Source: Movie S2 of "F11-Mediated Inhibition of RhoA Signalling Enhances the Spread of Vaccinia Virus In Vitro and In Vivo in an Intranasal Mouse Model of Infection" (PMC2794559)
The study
Vaccinia encodes F11, a protein that binds the host GTPase RhoA. The authors made recombinant viruses without F11 (ΔF11L) or with an F11 mutated in its RhoA-binding site (F11-VK), and compared them with the wild-type Western Reserve strain in cultured cells and mice.

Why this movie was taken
It is the ΔF11L member of a set of three, one per virus. A confluent monolayer of BS-C-1 cells under agarose is infected with ΔF11L virus encoding YFP-A3, a fluorescently tagged viral core protein that marks infected cells. Left panel: phase image of the monolayer. Right panel: YFP-A3 signal in greyscale, same field. Filming, with a 5x objective, starts when the first infected cell is detected, about 8 h after infection. Images were collected every 10 min; the file has 73 frames, about 20 min apart by the printed clock (hours:minutes), which runs from 00:00 to 23:59, although the caption says 48 h. No scale bar.

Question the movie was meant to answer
Without F11, what happens over time to the YFP-A3 signal, and to the shape, contacts and position of the cells in the monolayer?

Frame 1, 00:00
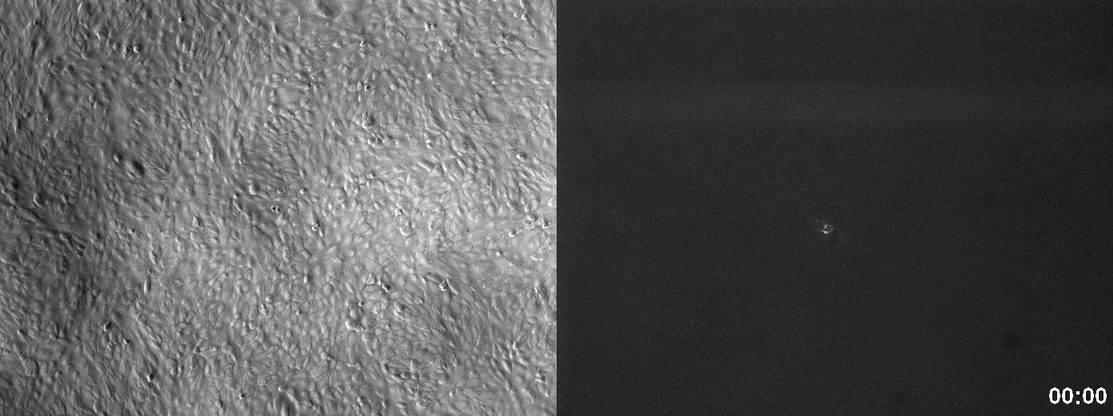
The system is a confluent sheet of BS-C-1 cells, monkey kidney epithelial cells, carrying a vaccinia infection that has just become detectable. Vaccinia replicates in cytoplasmic factories, and A3 is a core protein made late, after viral DNA replication, so YFP-A3 reports cells already building virions rather than cells just entered. New virions reach the cell periphery on microtubules, and those at the surface can be pushed into neighbours by actin tails. Agarose limits drift of released virus, so infection should mostly pass outward from cell to cell.

In other work, F11 binds RhoA and blocks its signalling to effectors such as ROCK and mDia, which loosens adhesion, promotes infected-cell migration and helps virus cross the cortical actin to exit. Here F11 is missing, so the movie tests whether cells stay in place and how far infection travels without that block.

At present, YFP-A3 marks one small site, probably a single cell: bright spots and an arc surround a darker centre, perhaps core protein gathered in factories beside the nucleus. The surrounding monolayer is closely packed and continuous, with no gap at this site. Scattered refractile cells occur across the sheet, far from the signal too, so they are probably dividing or dying cells unrelated to infection.

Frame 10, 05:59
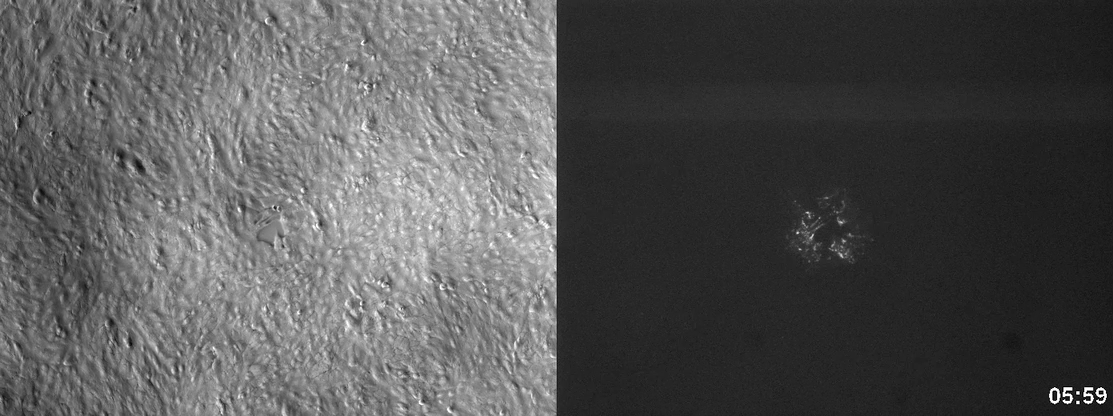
The infection has spread from its founder cell into the surrounding neighbours, forming a single compact focus even without F11. A separate YFP-A3 patch appears beside the first site by 00:40, more follow on other sides, and no distant focus arises, which supports local transfer under agarose. Because A3 is a late protein, each newly marked cell was probably entered hours earlier, so the signal trails the true infection front.

The monolayer also opens at the focus, and early. In phase, a small smooth gap shows beside the founder by about 02:39 and is clear by 03:59; by 05:59 it is angular and bordered by thin, stretched cell processes, some YFP-positive. The founder's bright cluster slides away from the widening gap by roughly one cell length and ends as a drawn-out spot on its rim, while the clusters on the other sides shift much less. The founder therefore seems to lose contacts on one side and retract, rather than detach. In other work F11 drives infected-cell contraction through RhoC and ROCK [PMC5425256]; here F11 is absent, so the pull has another source, perhaps ordinary contractility across weakened contacts. Beyond the focus, the sheet remains closely packed, with no clear outward migration.

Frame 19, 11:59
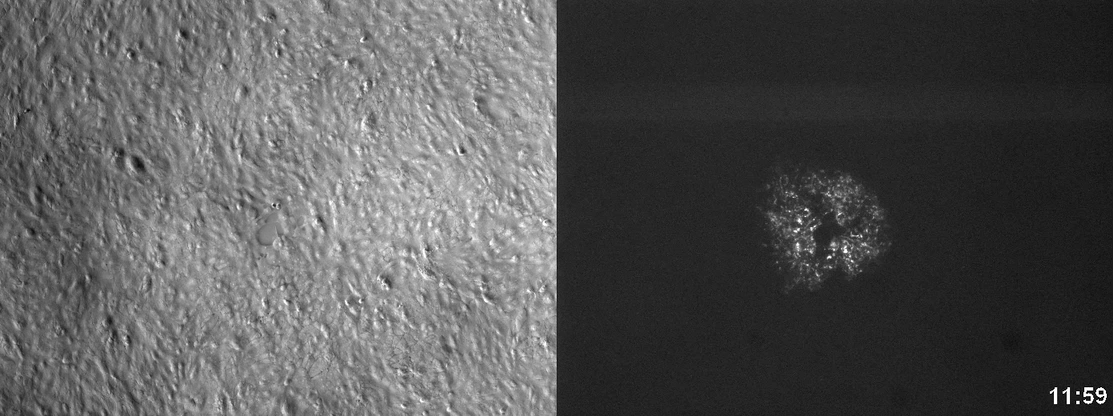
Infection keeps passing outward, cell to cell, while the infected cells largely hold their places. The YFP-A3 focus widens about 1.6-fold in six hours, fairly steadily, by adding marked cells around its rim, and no separate focus appears. Cells already marked also brighten and fill with more spots, as expected if they keep making core protein and assembling virions. Bright clusters inside the focus shift only slightly over these hours, so new infection, rather than migration of infected cells, probably accounts for most of the growth.

The central gap does not grow with the focus: its outline becomes smoother and rounder, but its size changes little after about 7 h. The founder's cluster stops sliding and stays on the rim, so the early retraction has ended and the founder has not been lost. A few smaller smooth openings appear close by, between the stretched processes along one edge and beside a neighbouring cell, so contacts next to the founder are still loosening a little. Farther out, YFP-positive cells remain packed and are hard to distinguish from uninfected neighbours in phase. Intact RhoA signalling may help preserve their adhesion, though this movie alone cannot show that.

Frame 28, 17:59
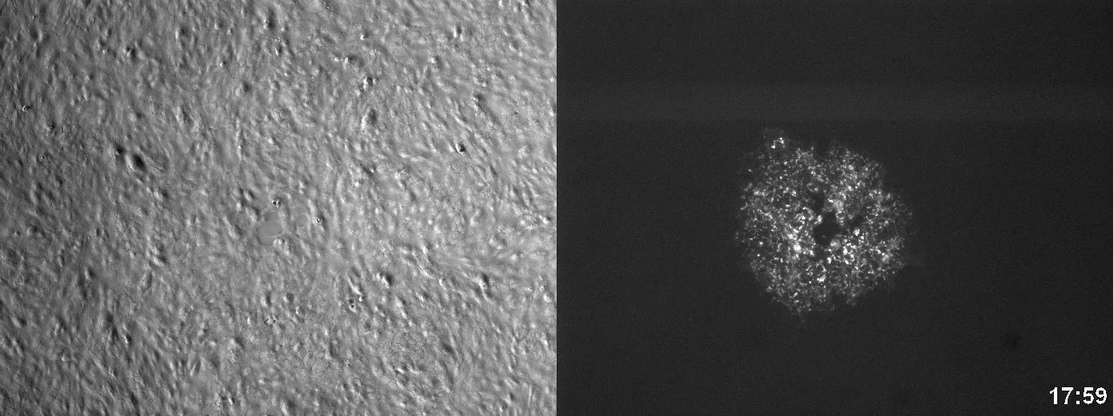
Without F11, the virus keeps advancing through the sheet as one contiguous focus, while the cells it has used stay in place. The YFP-A3 area widens about 1.4-fold, roughly doubling in area, and its edge advances at about the same pace as in the previous six hours. That fits repeated rounds of entry, replication and local transfer, each taking a similar time. One new outgrowth at the rim shows the sequence: faint signal by about 14:39, then bright clusters by 15:59 to 17:20, probably core protein accumulating in viral factories. The notch in the opposite rim partly fills.

Bright clusters near the centre barely move, again favouring new infection over migration. The central gap stays small and rounder in phase. One YFP-positive cell on its border withdraws the thin process it had stretched into the gap and becomes compact and lumpy, so it has probably lost its hold on the far side. Two small dim patches beside the gap coincide with smooth, bordered areas in phase, so they are probably small openings too, not just cells with little YFP-A3. Loosening thus stays confined to the founder's immediate neighbours; elsewhere the infected sheet looks continuous, with no obvious rounding or loss of contacts at this magnification.

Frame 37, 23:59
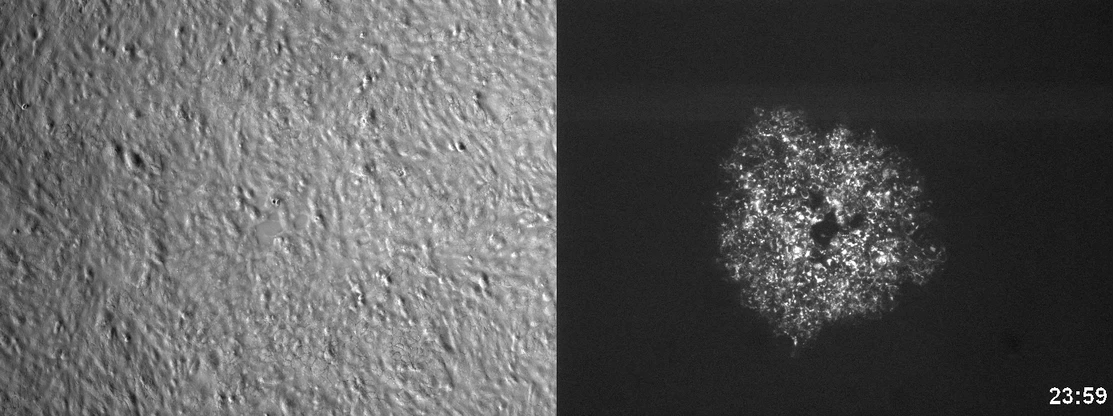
Infection continues outward through the sheet as one contiguous focus, with no sign that its pace is limited by how many cells are already infected. The YFP-A3 area widens about 1.3-fold, but its edge advances roughly as far as in the previous six hours, so the slower relative growth simply reflects a larger starting focus. A steadily moving front fits transfer to adjacent cells, each needing time to replicate the virus. At one rim, faint spots visible by 19:59 become a distinct patch by about 21:59, then brighten and join the main focus, suggesting local variation in when neighbours are infected or reach late expression.

Bright clusters near the centre still keep their positions. The gap stays small, although its outline becomes more angular again and a YFP-positive edge beside it looks drawn out, so bordering cells are probably still adjusting their shape and attachments. This tempers the earlier impression of steady rounding, but the gap does not expand with the infection. Elsewhere the infected cells still form a continuous sheet, without obvious rounding or outward migration.

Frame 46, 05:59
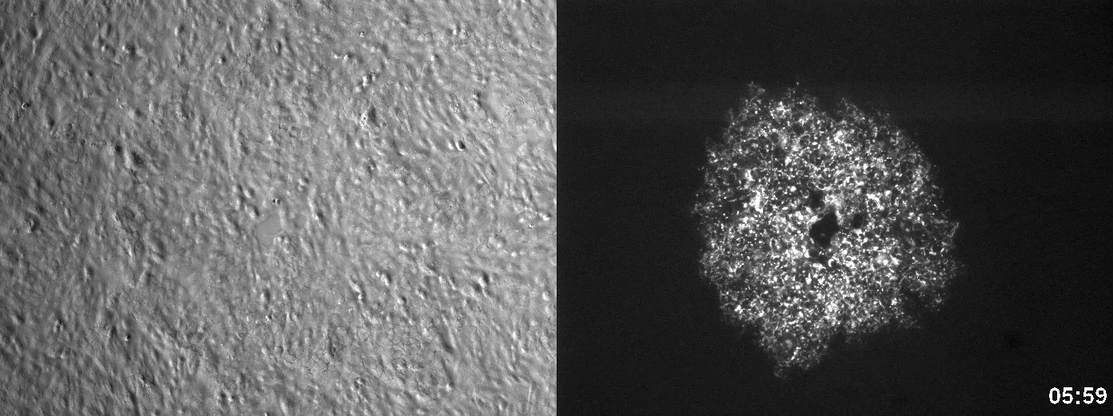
Thirty hours into filming, the virus is still recruiting neighbours as one contiguous focus, at close to its earlier pace. The YFP-A3 area widens about 1.2-fold, and its edge moves nearly as far as in the previous six hours; the fluorescence background dims toward the end, which makes the faint rim look as if it lags. A steady front again fits repeated local transfer, each round taking a similar time, with no sign yet that missing F11 or an ageing monolayer is limiting the spread.

Growth is uneven: cells in the upper indentations switch on late expression, so those bays partly fill, while a notch on the lower flank persists. Nearby transfer and variable timing between neighbours could explain both.

Inside the focus, bright clusters around the gap keep their positions, and the gap holds its size and angular outline. The infected cells therefore still appear anchored in a continuous sheet, with no visible rounding or dispersal even around the longest-infected site.

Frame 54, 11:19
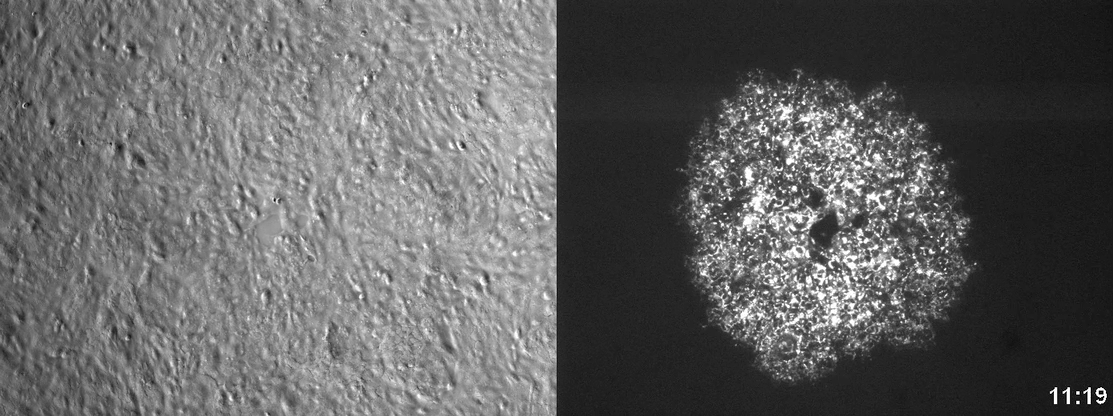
Infection still passes into adjoining cells, but its advance now slows. The YFP-A3 area widens only about 1.1-fold in just over five hours, and its edge moves at roughly three-quarters of the earlier pace, so a front moving steadily no longer describes the whole movie. Less efficient virus release without F11, or less receptive cells in an ageing sheet, are possible causes that cannot be separated here.

Much of the new late expression appears where the focus lagged. Cells along the lower flank fill much of the notch that had persisted, and the narrow projection beside it broadens into a lobe as its neighbours become YFP-positive. The focus therefore becomes rounder, as expected if cells flanked by infected neighbours receive virus from several sides.

Near the centre, the cells bordering the gap hold it at the same size and angular outline, and the bright clusters around it keep their positions. From about 08:39 a patch of cells next to the gap looks coarser in phase, with short bright edges, perhaps an early sign of cell damage after long infection. Even so, the longest-infected region shows no visible dispersal more than 35 hours into filming, so F11-deficient infection spreads through a sheet that stays largely anchored.

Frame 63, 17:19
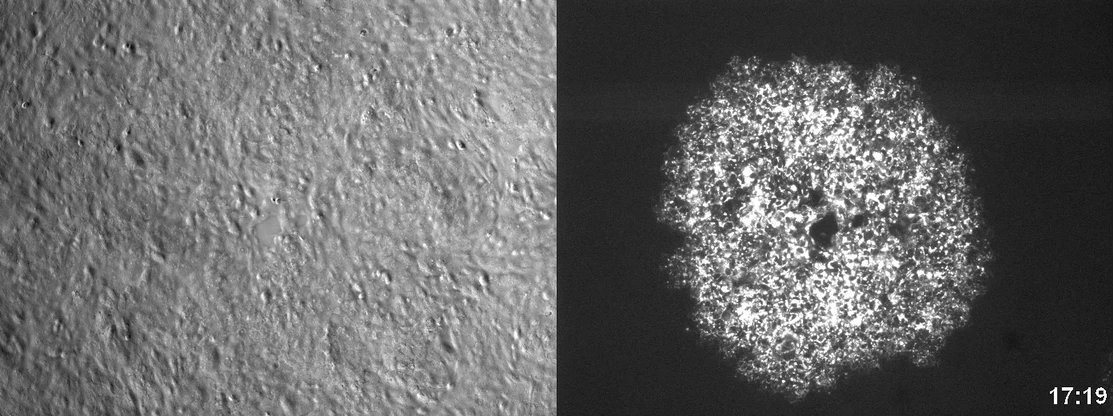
Cell-to-cell infection continues at the reduced pace without slowing further: the YFP-A3 area again widens about 1.1-fold, as neighbours all around the rim begin late expression. The virus therefore still spreads more than 41 hours into filming, so whatever limits its advance has not stopped it.

A second, separate YFP-A3 patch appears at the edge of the field by about 16:39 and extends along it by 17:19. Unmarked cells lie between it and the main focus, so it is probably the margin of a neighbouring plaque growing into view, though seeding by released virus cannot be excluded.

Recruitment remains patchy. Cells on the left flank become YFP-positive above and below a group that stays unmarked, leaving a new indentation by about 15:20, while cells beside a small spur on the opposite flank switch on and absorb it into the edge. Such irregularities probably reflect local differences in when cells receive virus or reach late expression.

Inside the focus, YFP-A3 brightens somewhat, consistent with continuing core-protein accumulation. Bright clusters and the angular gap keep their positions, and bordering cells neither close nor enlarge it. The phase image shows no wave of rounding or retraction following the front, further support for spread through anchored cells.

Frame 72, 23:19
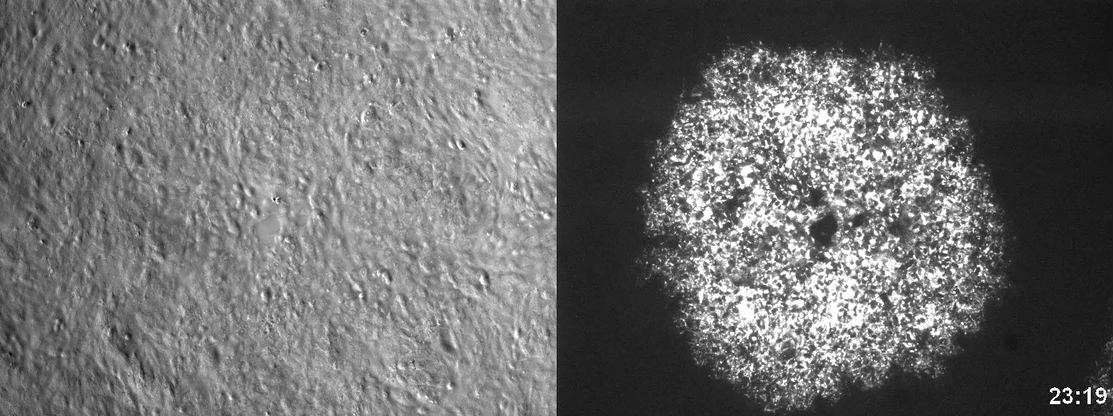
Without F11, the virus is still spreading from cell to cell after 47 hours, at about the same reduced pace. The YFP-A3 area widens roughly 1.1-fold as cells all round the rim gradually begin late expression. Cells in the bay along the upper rim and in the left-flank indentation become YFP-positive, so both partly fill, again suggesting delayed infection or expression rather than resistance.

The second YFP-A3 patch, at the edge of the field, brightens and widens inward from about 17:59, with new spots appearing along its margin. Its front is as broad and gradual as that of the main focus, which fits a neighbouring plaque growing into view better than a single newly seeded cell.

Cells around the central gap keep its size and angular shape, and nearby bright clusters stay put. The phase image still shows a continuous sheet without widespread rounding or outward migration. F11 is therefore not required for spread, and infected cells stay largely anchored here; whether F11 changes either needs the wild-type movie.

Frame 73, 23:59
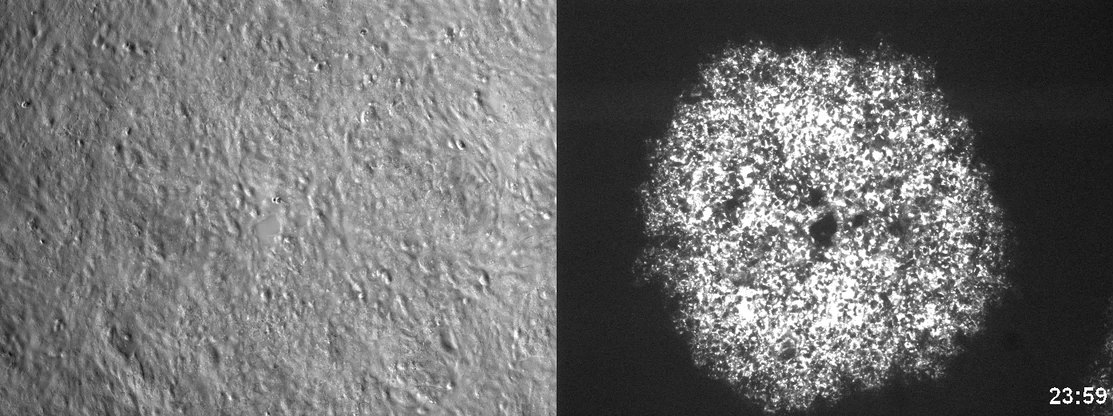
In these last 40 minutes the infection changes little: the edge of the focus advances only slightly, and the clearest activity is in cells already at the rim. On the left flank, faint YFP-A3 spots in the small outgrowth below the indentation become brighter and more numerous, and a few dim spots appear just beyond them. These cells are probably in early late-stage expression, accumulating core protein from virus received hours before. The indentation above them is still only partly filled, so its cells continue to lag.

Behind the rim, bright clusters and the central gap keep their positions, and the phase image still shows a largely continuous sheet. Across 48 hours, ΔF11L virus therefore spreads mainly by recruiting neighbours, with only a few small, early, lasting openings clustered around the founder site. That is consistent with infected cells keeping RhoA-dependent adhesion when F11 is absent, but RhoA activity was not measured here, and F11's contribution can only be judged against the wild-type and F11-VK movies.

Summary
Vaccinia copies itself in cytoplasmic factories and then makes core proteins, so YFP-A3 marks cells in late infection and trails the true front. The printed clock wraps once, giving about 48 h in total (frames about 40 min apart). At 0 h one small site is YFP-positive, probably a single cell. A gap opens beside it from about 2.7 h, as the founder's cluster retracts by about one cell length and then stays on the rim; a few smaller openings follow close by. From 12 to 48 h the focus widens about threefold, mainly because cells at its rim begin late expression, while bright clusters inside hold their positions. The front advances steadily to about 30 h, then at roughly three-quarters of that pace, unevenly by direction. Lagging bays and notches fill later. A second patch enters at the field edge from about 41 h, probably a neighbouring plaque. The gap neither closes nor grows with the focus, and the infected sheet stays largely continuous to the end.

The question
Without F11, YFP-A3 spreads from one site to a plaque nearly filling the field's height (0, 12, 30, 41 and 48 h), while the cells largely keep their contacts and positions. The only clear openings are the founder gap, seen from about 2.7 h and still small at 48 h, and a few smaller ones beside it; phase shows no widespread rounding, retraction or outward migration. In the companion wild-type movie, by contrast, a wide cell-free centre opens by 12 h, marked cells shift many times farther, and the plaque is about 1.4 times wider at 24 h; the F11-VK plaque is close in size to this one. Those are single plaques, so they suggest rather than prove what F11 adds. Individual shape and contacts are only partly answered, because single cells are barely resolved at 5x, and RhoA activity was not measured.

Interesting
1. The gap stays open for about 45 h, although uninfected epithelial sheets usually close gaps by crawling and by tightening an actomyosin cable [PMC4510701]. Infected cells may be unable to migrate or divide, perhaps because RhoA stays active. The persistence is clear, the cause a guess. Test: make similar small wounds in uninfected, ΔF11L and wild-type-infected sheets, with and without a ROCK inhibitor.

2. The front slows after about 30 h. Reduced virus release or a less receptive, ageing sheet could explain this. I am fairly confident of the slowing, since several ways of placing the edge agree, but not of its cause. Test: infect monolayers of different ages, track an early-gene reporter and measure released virus.

3. By 41–48 h, cells around the gap look dimmer than those in zones above and below, though infected longest. They may have exported virions, stopped synthesis or begun dying. Confidence is low: zones to either side are no brighter than the centre and many spots are saturated, so uneven illumination could explain it. Test: flat-field correction, a death dye and single-cell YFP-A3 tracking.

